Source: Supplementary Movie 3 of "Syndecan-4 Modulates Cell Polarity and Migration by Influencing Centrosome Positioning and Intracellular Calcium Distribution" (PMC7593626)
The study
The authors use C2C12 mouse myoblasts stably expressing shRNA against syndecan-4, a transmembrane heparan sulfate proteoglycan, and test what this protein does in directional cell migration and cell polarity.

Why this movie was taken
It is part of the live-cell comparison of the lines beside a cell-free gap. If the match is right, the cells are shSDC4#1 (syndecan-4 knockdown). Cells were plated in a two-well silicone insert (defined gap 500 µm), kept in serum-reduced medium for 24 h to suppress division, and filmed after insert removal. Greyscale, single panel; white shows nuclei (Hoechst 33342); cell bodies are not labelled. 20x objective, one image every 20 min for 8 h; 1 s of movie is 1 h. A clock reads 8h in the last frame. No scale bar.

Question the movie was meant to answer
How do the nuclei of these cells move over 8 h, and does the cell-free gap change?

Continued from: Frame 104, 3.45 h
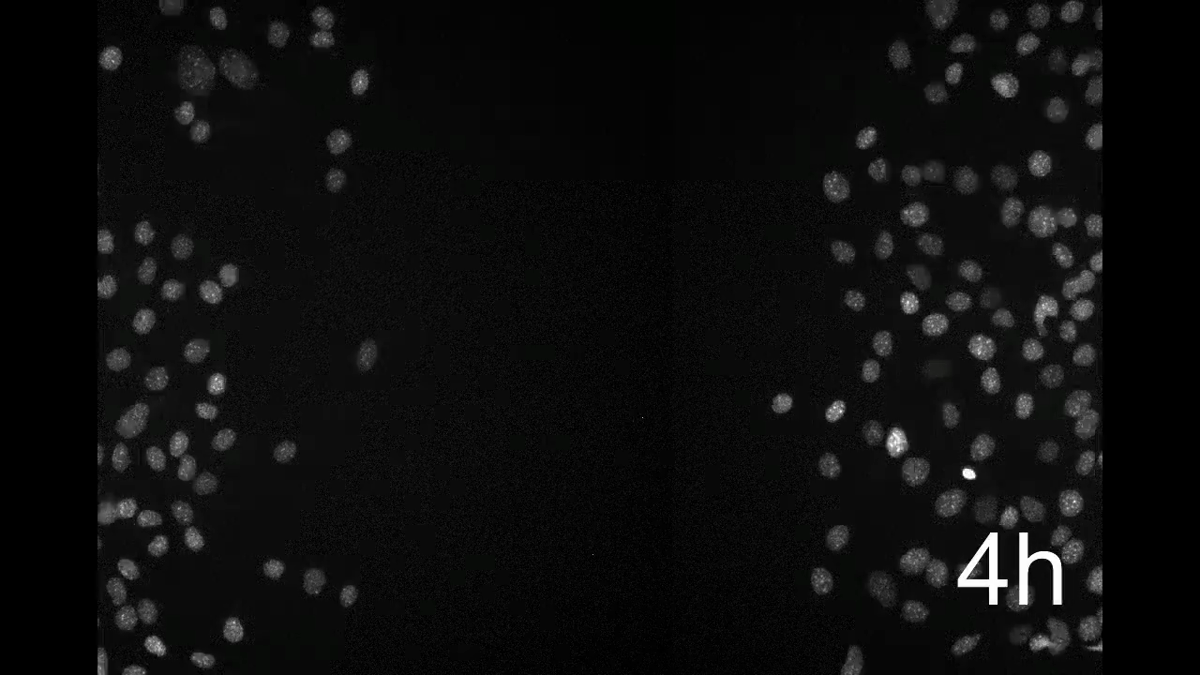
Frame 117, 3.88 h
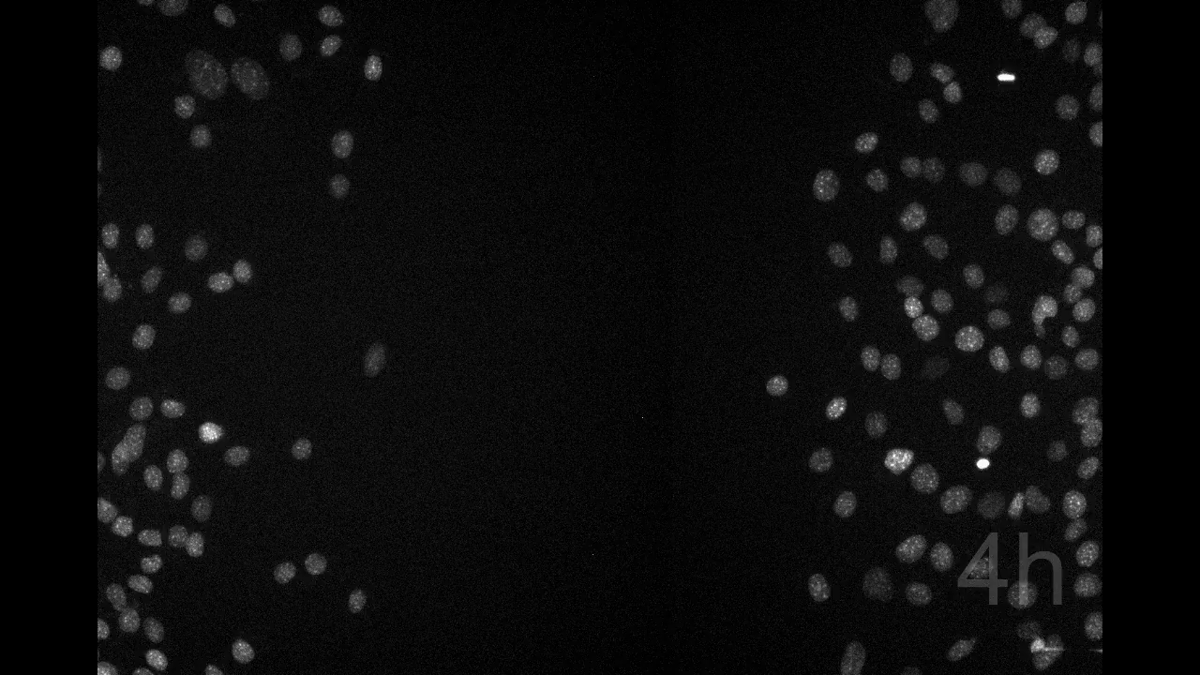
A myoblast deep in the straighter sheet has probably reached metaphase: a large, bright, mottled nucleus has been replaced within one new exposure by a narrow, dense chromatin bar, as expected of an edge-on plate. Pyknosis is less likely given the bar's shape. The plate lies across the border, so the daughters should separate along it, adding no direct advance. Division therefore persists despite serum reduction.

Both fronts move modestly. The ragged front's slender nucleus and most other border nuclei gain about a quarter to three-quarters of a nuclear width. The straighter front mostly gains half or less; its leader moves mainly along the border, by about a width, and two neighbouring edge nuclei slide past each other by up to about a nuclear length. Even leading cells now spend movement sideways, so direction loss is not just a follower trait, whatever its cause.

The larger intense nucleus has broadened and become clumpier, still fitting prophase. A nucleus near the ragged edge is also unusually bright, but its identity across the interval is uncertain.

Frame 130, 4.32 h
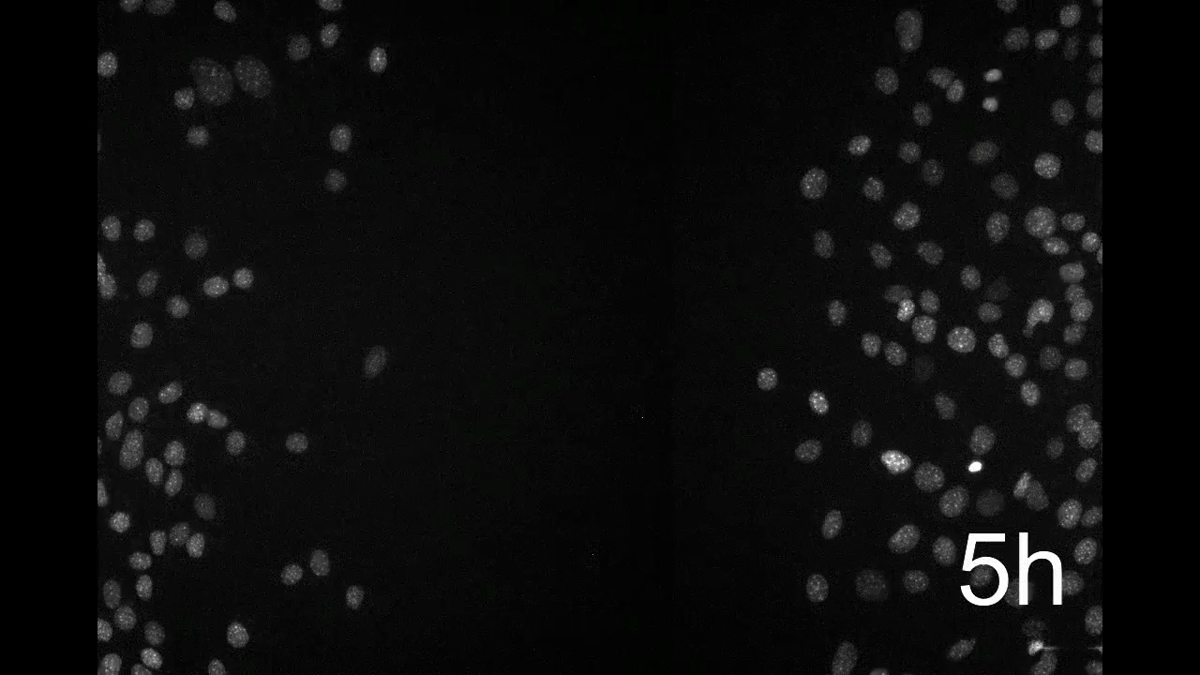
The dividing myoblast deep in the straighter sheet has entered late mitosis: its metaphase plate has been replaced, in one new exposure, by two compact, bright chromatin masses about a nuclear length apart. They lie along the border, confirming the predicted spindle orientation, so division adds a cell here without extending the front.

Migration is now one-sided. Most straighter-front border nuclei gain about a quarter to four-fifths of a nuclear width, the leader included, while many deeper nuclei move little toward the gap, arguing against drift. The ragged front stalls: its slender nucleus hardly moves and others gain or lose only slightly. Its advance is therefore intermittent, perhaps because protrusion is poorly sustained, though syndecan-4's role stays untested.

The bright nucleus near the ragged edge is replaced by two smaller, granular nuclei, either daughters or previously overlapping cells. The larger intense nucleus narrows, still mottled and without a plate, making prophase less certain. The dense body remains unsplit, still consistent with pyknosis.

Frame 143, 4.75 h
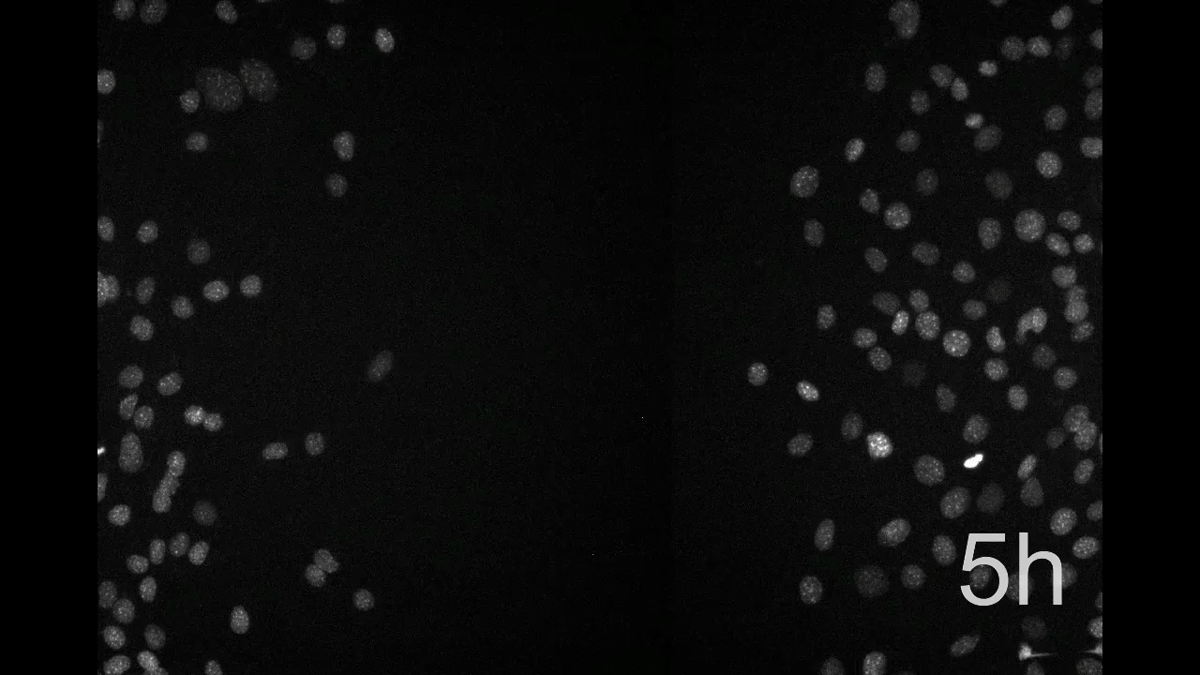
Both myoblast sheets advance again, so the ragged front's stall was brief. In the single new exposure of this interval, two of its nuclei gain about a nuclear length or more: one becomes elongated as it catches up with the cell ahead, and another closes up on its neighbour. These cells probably pull their nuclei forward in bursts, while the slender nucleus and most others gain only about a third of a width or less. Straighter-front nuclei, leader included, mostly gain a third to half a width. Some edge cells on both sides still move partly along the border.

The newly divided pair doubles its separation along the border and dims, consistent with daughters spreading and decondensing. The larger intense nucleus moves about a nuclear length obliquely gapward and rounds up, still mottled: a motile, living cell, with prophase still possible. The dense body is now longer and two-lobed. After hours of condensation, this suggests pyknotic chromatin beginning to fragment rather than a division, although an overlapping fragment could look similar.

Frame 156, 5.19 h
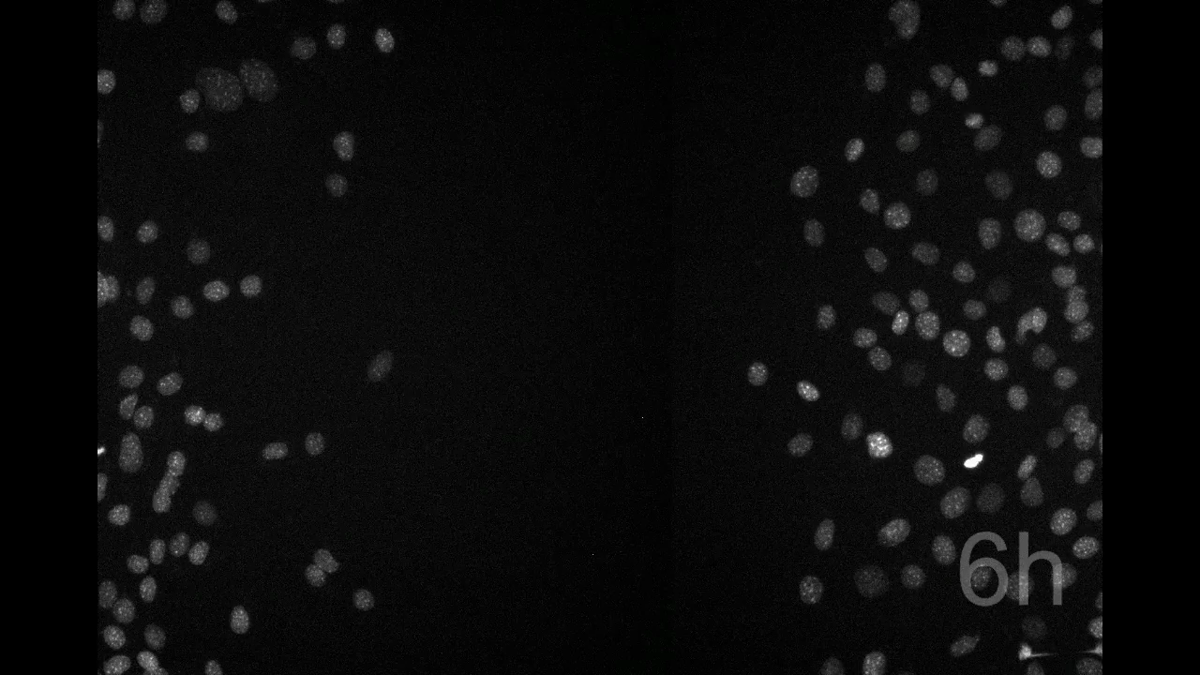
The myoblasts give no new information about migration here: the leaders of both fronts, the slender nucleus and the followers keep their positions, outlines and chromocenter patterns while the clock passes to 6 h. As in the earlier pauses, one exposure is probably still on display, so neither stalling nor any effect of syndecan-4 loss can be read from it.

The held image does show how loosely these cells advance. The slender nucleus lies about four nuclear lengths from its nearest neighbour, and the ragged front has scattered into small groups with bare-looking spaces between them. That fits myoblasts crawling largely as individuals, although unlabelled cell bodies could still touch.

The large, intense nucleus is rounded with coarse, separate chromatin clumps and no plate, so prophase remains possible but untested. The dense body is two-lobed and uniformly bright, still favouring pyknosis with early fragmentation; the next new exposure should help test both readings.

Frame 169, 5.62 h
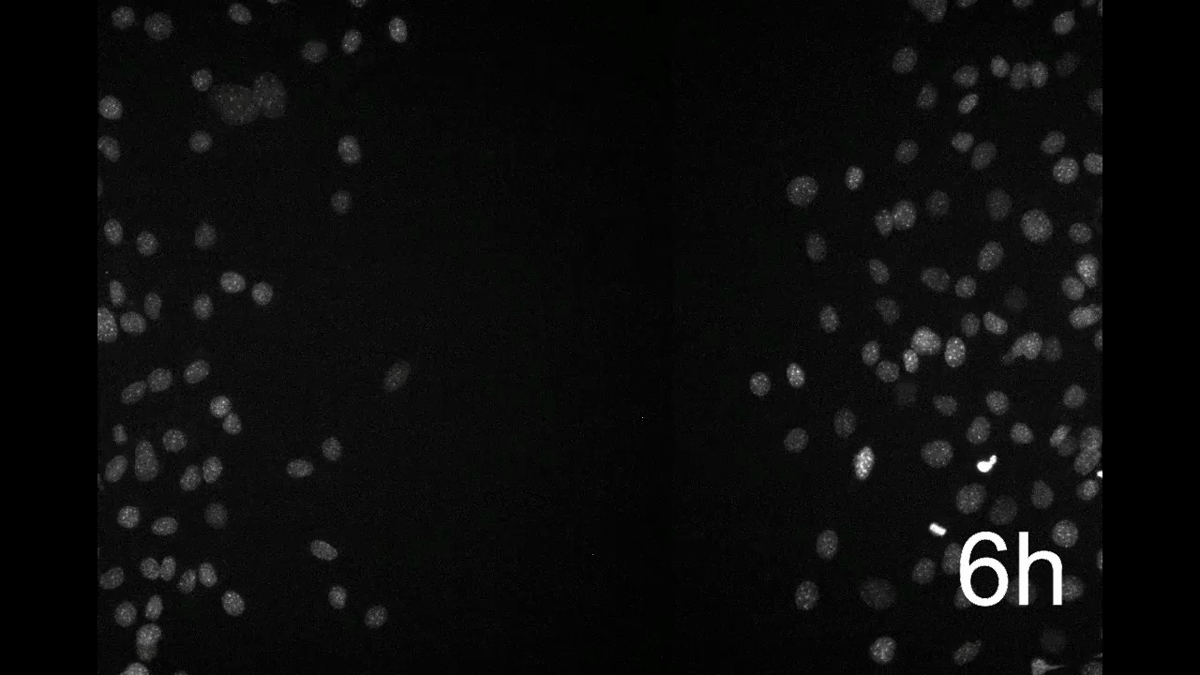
A myoblast near the straighter front has probably entered metaphase: within one new exposure its large oval nucleus gives way to a short, dense chromatin bar, though a condensed dying nucleus is possible. The bar points toward the gap, so daughters should again separate along the border.

The distance between the leaders of the two fronts still shrinks, by about half a nuclear width over two exposures. Most ragged-front nuclei, the slender one included, gain about half to one width, while the opposite leader barely moves. Many nuclei in both sheets shift the same way, so probable drift exaggerates this contrast. Two ragged-edge nuclei that had closed up are now well apart, perhaps by contact-induced repulsion, fitting loosely coupled cells.

The large intense nucleus elongates, still mottled and without a plate; hours in this state make prophase unlikely, so I withdraw that suggestion. The dense body stretches into two unequal lobes joined by a thin neck, strengthening the case for fragmentation of a dying nucleus.

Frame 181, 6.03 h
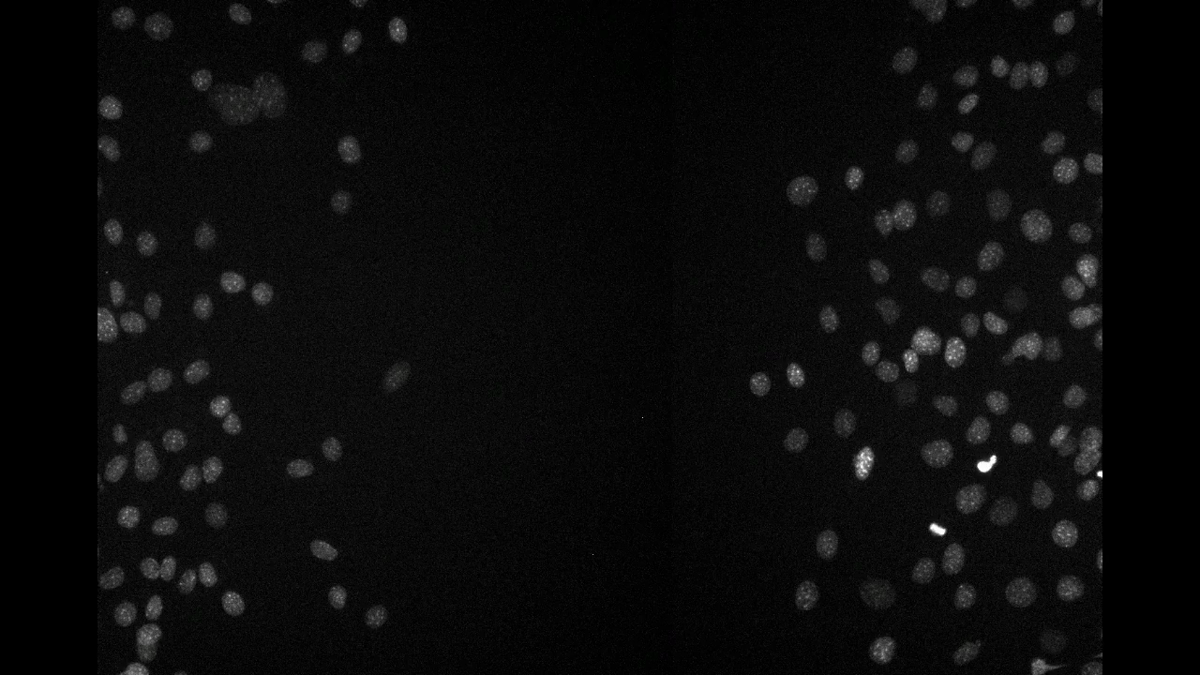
The myoblasts give no new information on migration or gap closure: both leaders, the slender nucleus and the followers in each sheet keep their positions, outlines and chromocenter patterns while only the clock fades. As in the earlier pauses, one exposure is probably still on display, so this stillness is not evidence of stalling or of an effect of syndecan-4 loss.

The fading clock uncovers a few more cells of the straighter sheet near the suspected metaphase. Their nuclei are oval with distinct chromocenters, as in interphase, so division here is confined to scattered single cells.

The suspected plate itself is uniformly dense and noticeably shorter than neighbouring nuclei are long, so a condensed dying nucleus stays a real alternative. A metaphase cell should show two separating chromatin masses within the next exposure or two, whereas a pyknotic one should stay compact or fragment. The two-lobed body still looks like fragmenting dead chromatin, but an unchanged image cannot strengthen that.

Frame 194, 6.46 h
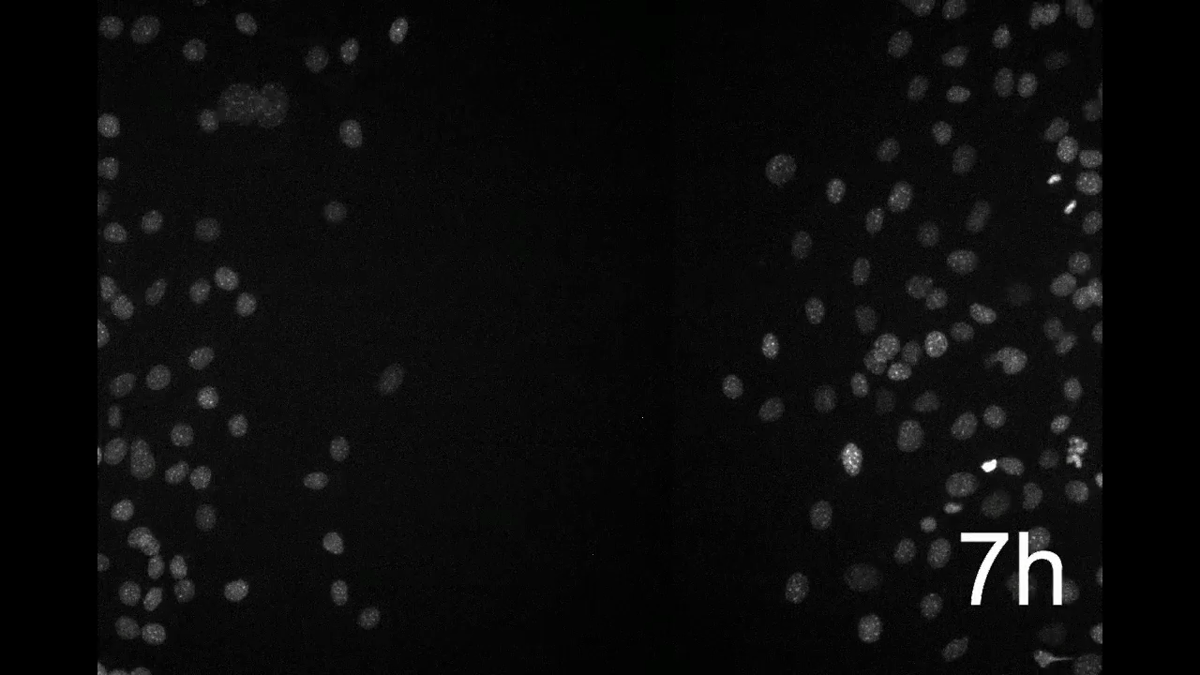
The suspected plate near the straighter front was a true metaphase, so the dying-nucleus alternative falls away: its chromatin has split into two compact bodies that draw apart and dim over two new exposures. They separate obliquely, more toward the gap than I predicted, perhaps because the spindle turned or the daughters moved. Deeper in that sheet, a second cell's chromatin condenses into one bright body, then parts into two parallel bars, as in anaphase. A third nucleus there is now a cluster of bright clumps, either prometaphase or apoptotic fragmentation.

Both fronts advance modestly once a shared shift is set aside: in the first of the two exposures every part of both sheets moves the same way by about 0.4 of a nuclear width, probably stage drift, which makes the straighter front look faster and the ragged one look as if it retreats. Allowing for that, the leader gains just under one width and most edge neighbours less, while ragged-edge nuclei gain up to about 0.8 and the slender one barely moves. A wide gap remains.

The dense body stretches, then rounds up without its lobes visibly separating, weakening my fragmentation reading though not pyknosis.

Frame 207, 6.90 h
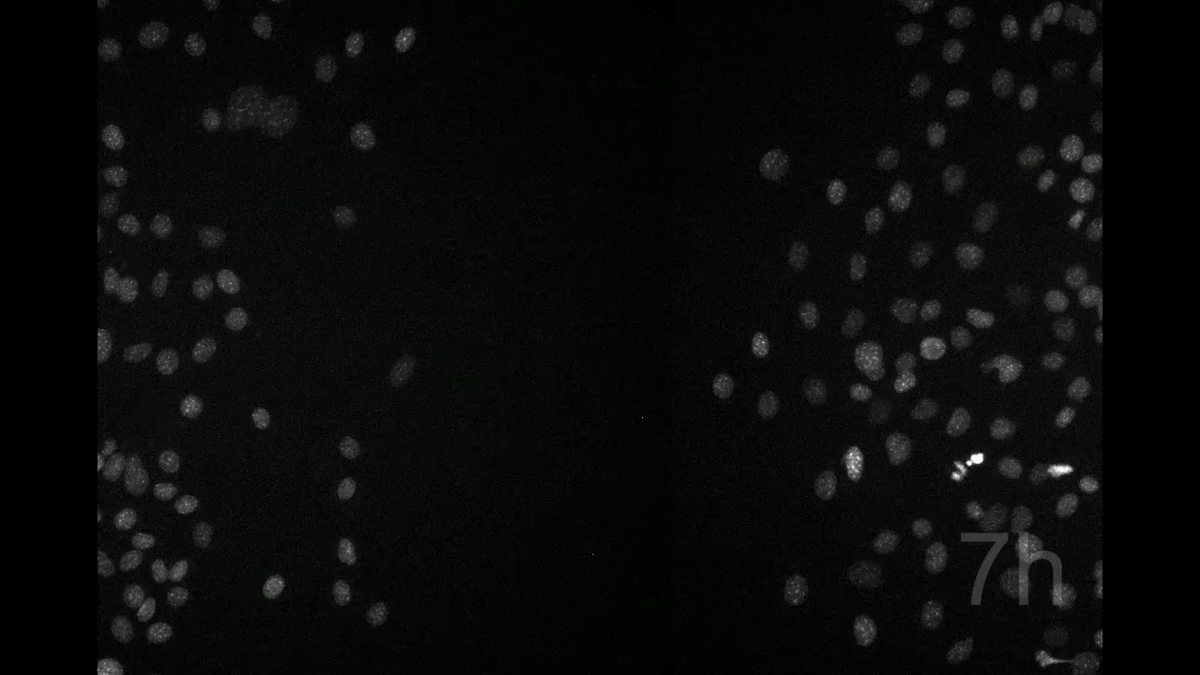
The suspected prometaphase is confirmed, and apoptosis falls away for that cell: within one new exposure its chromatin clumps have aligned into a bright metaphase bar deep in the straighter sheet. The bar points toward the gap, so the daughters should separate along the border. The earlier anaphase pair has moved farther apart, dimmed and swelled, as expected of telophase.

Beside the dense body, where a large interphase nucleus lay, two short parallel chromatin bars now face each other, as in early anaphase; dead fragments are possible but would not usually line up this way. A small speck between the bars and the rounded dense body could be a stray chromosome or a piece of the dying nucleus.

Both fronts advance, narrowing the space between the leaders by about four-fifths of a nuclear width. The slender nucleus and most ragged-edge neighbours gain about half a width, and a few followers gain over a nuclear length, arguing again for bursts. On the straighter front the foremost two gain about half a width, but others barely move and one slides along the border. Syndecan-4's part still needs the controls.

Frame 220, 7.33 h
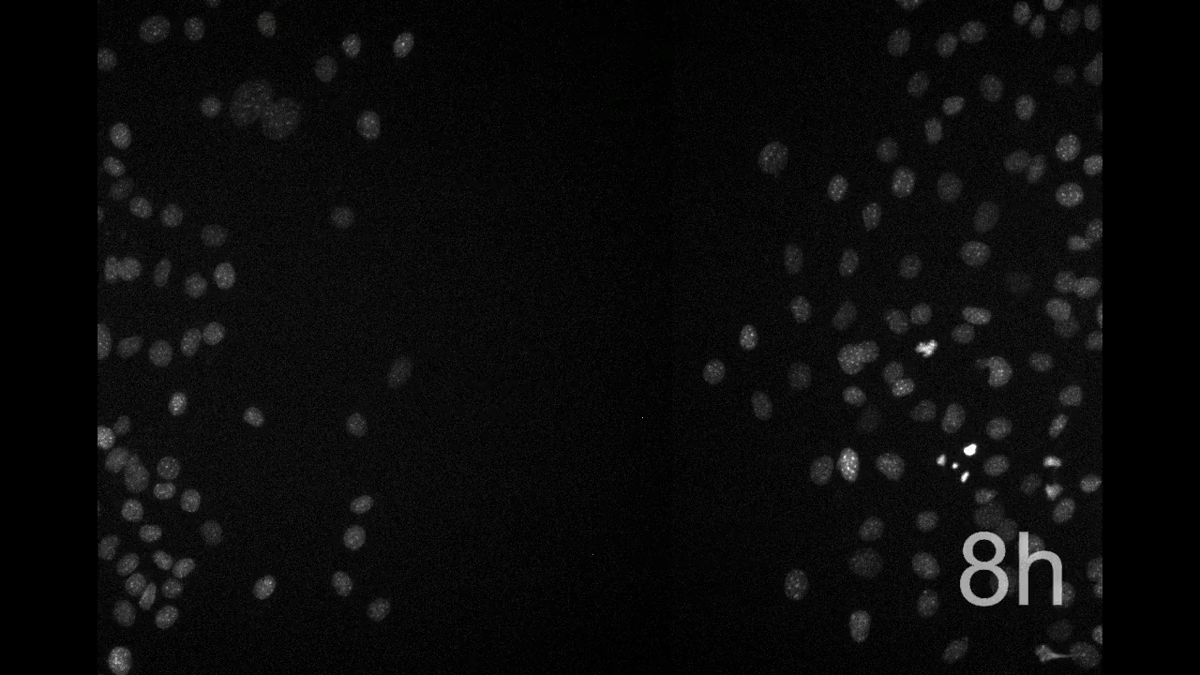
Three myoblasts in the straighter sheet are now in mitosis. The metaphase bar has split within one new exposure into two bright masses separating along the border, as predicted, so its daughters should add density rather than advance. Nearer the front, a bright round nucleus has been replaced by a compact, irregular chromatin body with about twice the Hoechst signal of interphase neighbours, probably prometaphase or early metaphase. The paired bars beside the dense body have become two masses about a nuclear length apart, equal in Hoechst content, as expected of late anaphase to telophase. The speck lies midway between them, where a lagging chromosome would sit, though a fragment of the dense body is possible. The dense body stays separate and intact, still consistent with pyknosis.

With the clock at 8h, the gap remains wide, and the leaders have closed by only about a third of a nuclear width. Most straighter-edge nuclei gain up to two-thirds, the foremost also sliding along the border. On the ragged front a few advance, two neighbours move apart, the slender nucleus barely moves and several followers retreat; a small drift may exaggerate the contrast. Motility persists but direction is poorly shared; attributing this to syndecan-4 requires the controls.

